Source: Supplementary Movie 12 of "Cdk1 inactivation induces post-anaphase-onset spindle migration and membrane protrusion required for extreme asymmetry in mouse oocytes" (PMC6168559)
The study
The authors film live mouse oocytes, removed from their follicles, in the first meiotic division. They use drugs to test how the cell-cycle kinase Cdk1, protein degradation and the cytoskeleton affect the spindle, the chromosomes and the cell outline.

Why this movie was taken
Cdk1 inactivation and proteasome-dependent protein degradation normally occur together at the end of meiosis I, and this experiment separates them. The oocyte was treated with the proteasome inhibitor MG132 (added at 4 h after germinal vesicle breakdown, GVBD, according to the methods), then with the Cdk1 inhibitor flavopiridol; the exact time of flavopiridol addition is not stated for this movie, but is probably about 6 h. Single panel: brightfield shows the whole oocyte, merged with maximum projections of fluorescence. By the colours stated for the companion movies, red is chromosomes (H2B-RFP) and green is the spindle (SiR-Tubulin). The clock is hours:minutes after GVBD, 06:00 to 07:45, one frame every 5 min. No scale is given for the movie.

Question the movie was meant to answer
With the proteasome inhibited, what do the spindle, chromosomes and cell outline do after Cdk1 is inhibited, and when?

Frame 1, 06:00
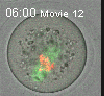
This mouse oocyte is in meiosis I, held by Cdk1-cyclin B activity with its chromosomes condensed and an acentrosomal, bipolar microtubule spindle around them. Normally, once bivalents are attached, APC/C sends securin and cyclin B to the proteasome. Both restrain separase (PMC9656630), so their loss lets it cut arm cohesin and homologues part, while falling Cdk1 activity also permits cytokinesis. Actin meanwhile moves the spindle toward the cortex, where an actomyosin ring pinches off a small polar body. Here MG132 should keep securin, and through it cohesin, in place, while flavopiridol removes Cdk1 activity, asking which exit events need only the kinase to fall. Because the kinase is itself one brake on separase, securin is the brake expected to remain.

The oocyte now looks like an MG132-arrested metaphase I cell. SiR-Tubulin marks a long spindle with two broad poles, and H2B-RFP marks one chromosome mass across its middle, with no separated sets. The mass is loose, and one clump sits at its edge, perhaps an imperfectly aligned bivalent, although projection may exaggerate this. The spindle is off-centre, one pole nearer the cortex, so migration has probably begun, but one frame cannot show movement. The outline is round, without bulge or furrow, so nothing visible yet indicates a response to Cdk1 inhibition; flavopiridol may have only just been added.

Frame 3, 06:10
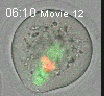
The oocyte has begun to deform, opening a polar protrusion while its chromosomes remain together. By 06:05 the cortex on both sides of the near spindle pole was flattening, and by 06:10 that end has become a broad bulge, without a furrow. The spindle and chromosomes shift toward the bulge relative to the cell body, while cytoplasmic granules move the other way. The spindle also lengthens by about one-seventh, mostly by 06:05, with both halves growing. Elongation is a step normally seen in anaphase, yet here it comes without any parting of the chromosomes.

Probably flavopiridol has already lowered Cdk1 activity, releasing the brake on RhoA and actomyosin, as Cdk1 inhibition does in starfish oocytes (PMC5636809). A contracting cortex would pressurise the cytoplasm and bulge where it is weakest, over the spindle, and the flow could carry the spindle outward. Pushing by the lengthening spindle is another possibility, but a gap still separates its pole from the membrane.

H2B-RFP still marks a single mass, now more compact with its edge clump closer in, as expected if MG132 preserves securin and cohesin. Shape change has therefore started without visible homologue separation.

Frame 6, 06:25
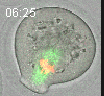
The oocyte is turning its broad bulge into a necked protrusion, as if cytokinesis were starting without anaphase. The cortex first indents on one flank at 06:15 and deepens there by 06:20. By 06:25 the opposite flank also has a shallow notch, so constriction is lopsided and the base remains wide. An actomyosin ring, freed from Cdk1 inhibition, probably drives it, although neither actin nor myosin is labelled.

The spindle meanwhile shortens by about one-seventh, reversing its brief lengthening. Both poles come closer to the chromosomes by similar amounts, so the whole spindle is contracting rather than one half. Its outer pole reaches only the base of the protrusion, while the chromosomes edge outward. SiR-Tubulin increasingly overlaps the chromosomes, perhaps because microtubules rebundle across the spindle middle as Cdk1 substrates lose phosphate, or simply because the shrinking spindle packs them closer in projection.

H2B-RFP still marks one mass, inside the oocyte body, with no separating sets. Cortical and spindle changes are thus proceeding without homologue separation, as expected if cohesin persists.

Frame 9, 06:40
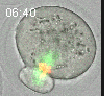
The oocyte is now pinching off a polar body-like lobe across its unseparated chromosomes. The shallow flank is still behind at 06:30 but catches up by 06:40, when notches of similar depth on both sides leave a rounded lobe on a narrowed base. The lobe's tip hardly advances. Instead, the notches move back along the spindle toward the chromosomes, while the chromosomes advance to meet them by about a twentieth of the oocyte's diameter, roughly half as far. The outer half-spindle is therefore enclosed mainly by inward cortical remodelling, helped by outward movement of the chromosomes. Its outer pole barely advances, so the spindle keeps shortening. A contractile ring probably drives this, positioned by spindle signals that need no anaphase.

H2B-RFP marks a compact mass at the neck, with a short arm reaching into the lobe. That arm was already pointing outward earlier and lengthens by 06:35, so the spindle may be pulling one bivalent or the constriction squeezing it; no second set moves toward the inner pole, which argues against anaphase. SiR-Tubulin persists on both sides of the mass. Closure cannot be judged in projection, but trapped chromosomes could obstruct it.

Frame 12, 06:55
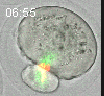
The oocyte is tightening its cleavage around chromosomes that still have not separated into two sets. One notch cuts in until, by 06:55, it almost meets the chromatin, and the neighbouring cortex straightens. On the other flank the lobe now lies against the oocyte, hiding the true neck width. From 06:50 the oocyte outline becomes uneven on both sides of the lobe, and by 06:55 one flank shows a faint double edge, as if membrane were lifting in small blebs. Actomyosin contraction probably continues, but the chromatin across the base argues against clean abscission so far.

H2B-RFP shows the main mass flattening along the cleavage plane, while its arm lengthens and thins, reaching well into the lobe by 06:55. The arm stays continuous with the mass, and no matching set moves toward the inner pole. Intact arm cohesion could therefore be holding bivalents together while the ring squeezes them or outer microtubules pull on them; these frames cannot separate the two.

The inner half-spindle loses about a third of its area but stays bright beside the chromatin, while the outer half persists inside the lobe and the two are joined by a narrow waist. Microtubules are probably being gathered toward the neck as the spindle is remodelled and the closing cleavage compresses it.

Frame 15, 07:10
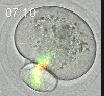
The oocyte is drawing its chromatin out to both sides of the cleavage plane without cleanly parting it. Through 07:00 and 07:05 the H2B-RFP arm in the lobe broadens and reaches closer to the tip, while the mass at the neck shrinks. A second arm then appears at 07:05 and by 07:10 extends inward along the remaining inner half-spindle. The absence of inward movement, used earlier as evidence against anaphase, therefore no longer holds. However, chromatin still bridges the neck and the two arms are unequal, unlike normal homologue segregation. Constriction probably extrudes cohesin-linked bivalents both ways, perhaps with microtubules pulling along the half-spindles; some homologue separation cannot be excluded.

On the inner side SiR-Tubulin draws back toward the neck, but the bundle left beside the chromatin remains bright, and microtubules in the lobe do not decline. The spindle is therefore condensing around the chromatin rather than simply dissolving. The oocyte flank beside the neck swells outward; its double outline is widest at 07:00, confined near the neck at 07:05 and smooth by 07:10. This resembles a bleb, where pressurised cytoplasm lifts membrane from the cortex, followed by cortical repair.

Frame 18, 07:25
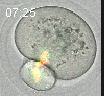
The oocyte is dividing its chromatin into two unequal-looking masses while the spindle around them collapses. From 07:15 to 07:20 the inner H2B-RFP arm thickens near its base, and by 07:25 it is a broad column reaching a little deeper into the oocyte. The bar of chromatin along the cleavage plane narrows at the same time, so the inner mass is probably fed from the neck. The lobe's chromatin does not advance; it shortens slightly from the tip. The two masses still meet at the neck, so complete separation is not shown. Constriction squeezing cohesin-linked bivalents apart remains a likely explanation, but homologue separation cannot be excluded.

SiR-Tubulin beside the chromatin fades on both sides, now including the lobe, and what remains largely overlaps H2B-RFP. Microtubules away from chromatin are probably depolymerising as Cdk1 activity stays low, which makes sustained spindle pulling less likely. The oocyte outline is nearly stable and the lobe rounds slightly, so most of the shape change is over.

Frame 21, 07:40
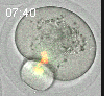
The oocyte is gathering its chromatin into compact masses on either side of the cleavage plane as its spindle collapses. In the lobe, the long H2B-RFP column shortens a little by 07:30, then rounds up by 07:35 and stays compact, its outer end having drawn back toward the neck. Chromatin retreating this way is not being pulled outward. Probably it recoils as microtubule support fails, helped by tethering through the neck, although chromosomes clustering at M-phase exit would look similar.

The neck chromatin now sits mainly on the oocyte side, between a persistent inner column and the neck, and a thinner strand still links it to the lobe. Clean segregation and completed abscission therefore remain unproven; persistent cohesion is a likely cause.

SiR-Tubulin now lies mostly over chromatin on both sides: over the lobe's clump, along the thin strand and along the inner column, at broadly similar brightness. Microtubules have therefore collapsed onto the chromosomes rather than surviving only in the lobe. A weaker haze around the inner column could be dispersing spindle or new cytoplasmic microtubules. The oocyte outline holds steady while the lobe rounds further, so its cortex is probably still under tension.

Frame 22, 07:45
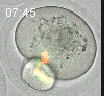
The lobe's chromatin no longer holds its compact form. Within five minutes H2B-RFP there spreads from a clump into a long band, running obliquely across the lobe to its far flank beside the oocyte. SiR-Tubulin lies along the whole band, so microtubules are still associated with this chromatin and may be reorienting it. Alternatively, contents swung round as the lobe settled, so a column seen nearly end-on now lies side-on. The compaction and recoil I inferred at 07:40 may therefore have been partly a projection effect.

A thin strand, now narrower and longer, still runs from the lobe's chromatin to the mass just inside the oocyte. It looks stretched, as expected if persistent cohesin tethers chromosomes through the neck, although cohesin is not labelled.

The oocyte outline is stable. With the proteasome inhibited, protrusion, cleavage and spindle shrinkage thus all proceeded by 07:45, but orderly chromosome segregation did not, and completed abscission remains unproven.

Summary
A meiosis I oocyte normally lowers Cdk1 activity and destroys securin together, so cytokinesis coincides with homologue separation. Here MG132 should block the destruction while flavopiridol removes kinase activity. At 06:00 the oocyte was round, with a long, off-centre bipolar spindle and one chromosome mass. Its cortex flattened by 06:05 and bulged over the near spindle pole by 06:10, as the spindle lengthened by about one-seventh. From 06:15 the base indented, first on one flank, while the spindle shortened again by a similar amount by 06:25. By 06:40 both flanks were equally notched and the cleavage had moved back to the advancing chromosomes, enclosing the outer half-spindle in a polar body-like lobe, probably through actomyosin contraction. Chromatin stretched into the lobe by 06:55 and inward from 07:05, while one oocyte flank briefly blebbed. By 07:25 it formed two unequal-looking masses meeting at the neck, as microtubules away from chromatin faded. At 07:45 a thin strand still joined the masses. The lobe and oocyte outlines were then nearly stable, but abscission was not demonstrated.

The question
The movie answers partly. The oocyte bulges by 06:10, begins furrowing at 06:15–06:25 and has a constricted lobe by 06:40–06:55. Its spindle lengthens briefly, shortens from 06:10 and has largely lost microtubules away from chromatin by 07:25. Chromosomes stay in one mass until about 06:40, then are drawn unequally across the neck, with a strand persisting at 07:45. In the companion oocyte given flavopiridol without MG132, protrusion has also begun by 06:10, but two chromosome sets are already parted by a clear gap. Proteasome block thus seems to spare the cortical response while preventing orderly anaphase, consistent with a fall in Cdk1 being sufficient for protrusion and cleavage. Exact delays cannot be measured because flavopiridol timing is not stated here. This single oocyte has no MG132-only comparison, proteasome block is not measured and flavopiridol inhibits other CDKs. Cdk1 inhibition also lifts one of separase's two brakes (PMC9656630), so some homologue separation cannot be excluded.

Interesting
First, chromatin moves to both sides of the neck after cleavage reaches it (06:40–07:25). Cohesin-linked bivalents may be squeezed or pulled apart, or some homologues may separate. A companion oocyte given flavopiridol before proteolysis normally begins also ends with two masses joined by a thread, favouring entrapment by the cleavage. The movement is clear; its cause is not. Kinetochore tracking, a separase sensor and Rec8 staining, with myosin inhibition or nocodazole after furrowing begins, would help.

Second, the spindle collapses onto chromatin: at 07:40–07:45 SiR-Tubulin remains along the inner column, the strand and the lobe's chromatin at broadly similar brightness. Chromatin may protect nearby microtubules, or the strand may include a compacted spindle remnant. I am moderately confident of the overlap; projection and the bright lobe limit comparison. Three-dimensional imaging with tubulin photobleaching would measure turnover.

Third, the furrow starts near the outer pole, stronger on one flank, then moves back to the chromosomes (06:15–06:40). Spindle or chromatin signals may reposition the contractile zone. In mouse eggs at meiosis II, furrowing also starts on one side near the spindle (PMC3179692). The shift is fairly clear, the mechanism speculative. Live RhoA and myosin reporters, with displaced spindles, could test it.

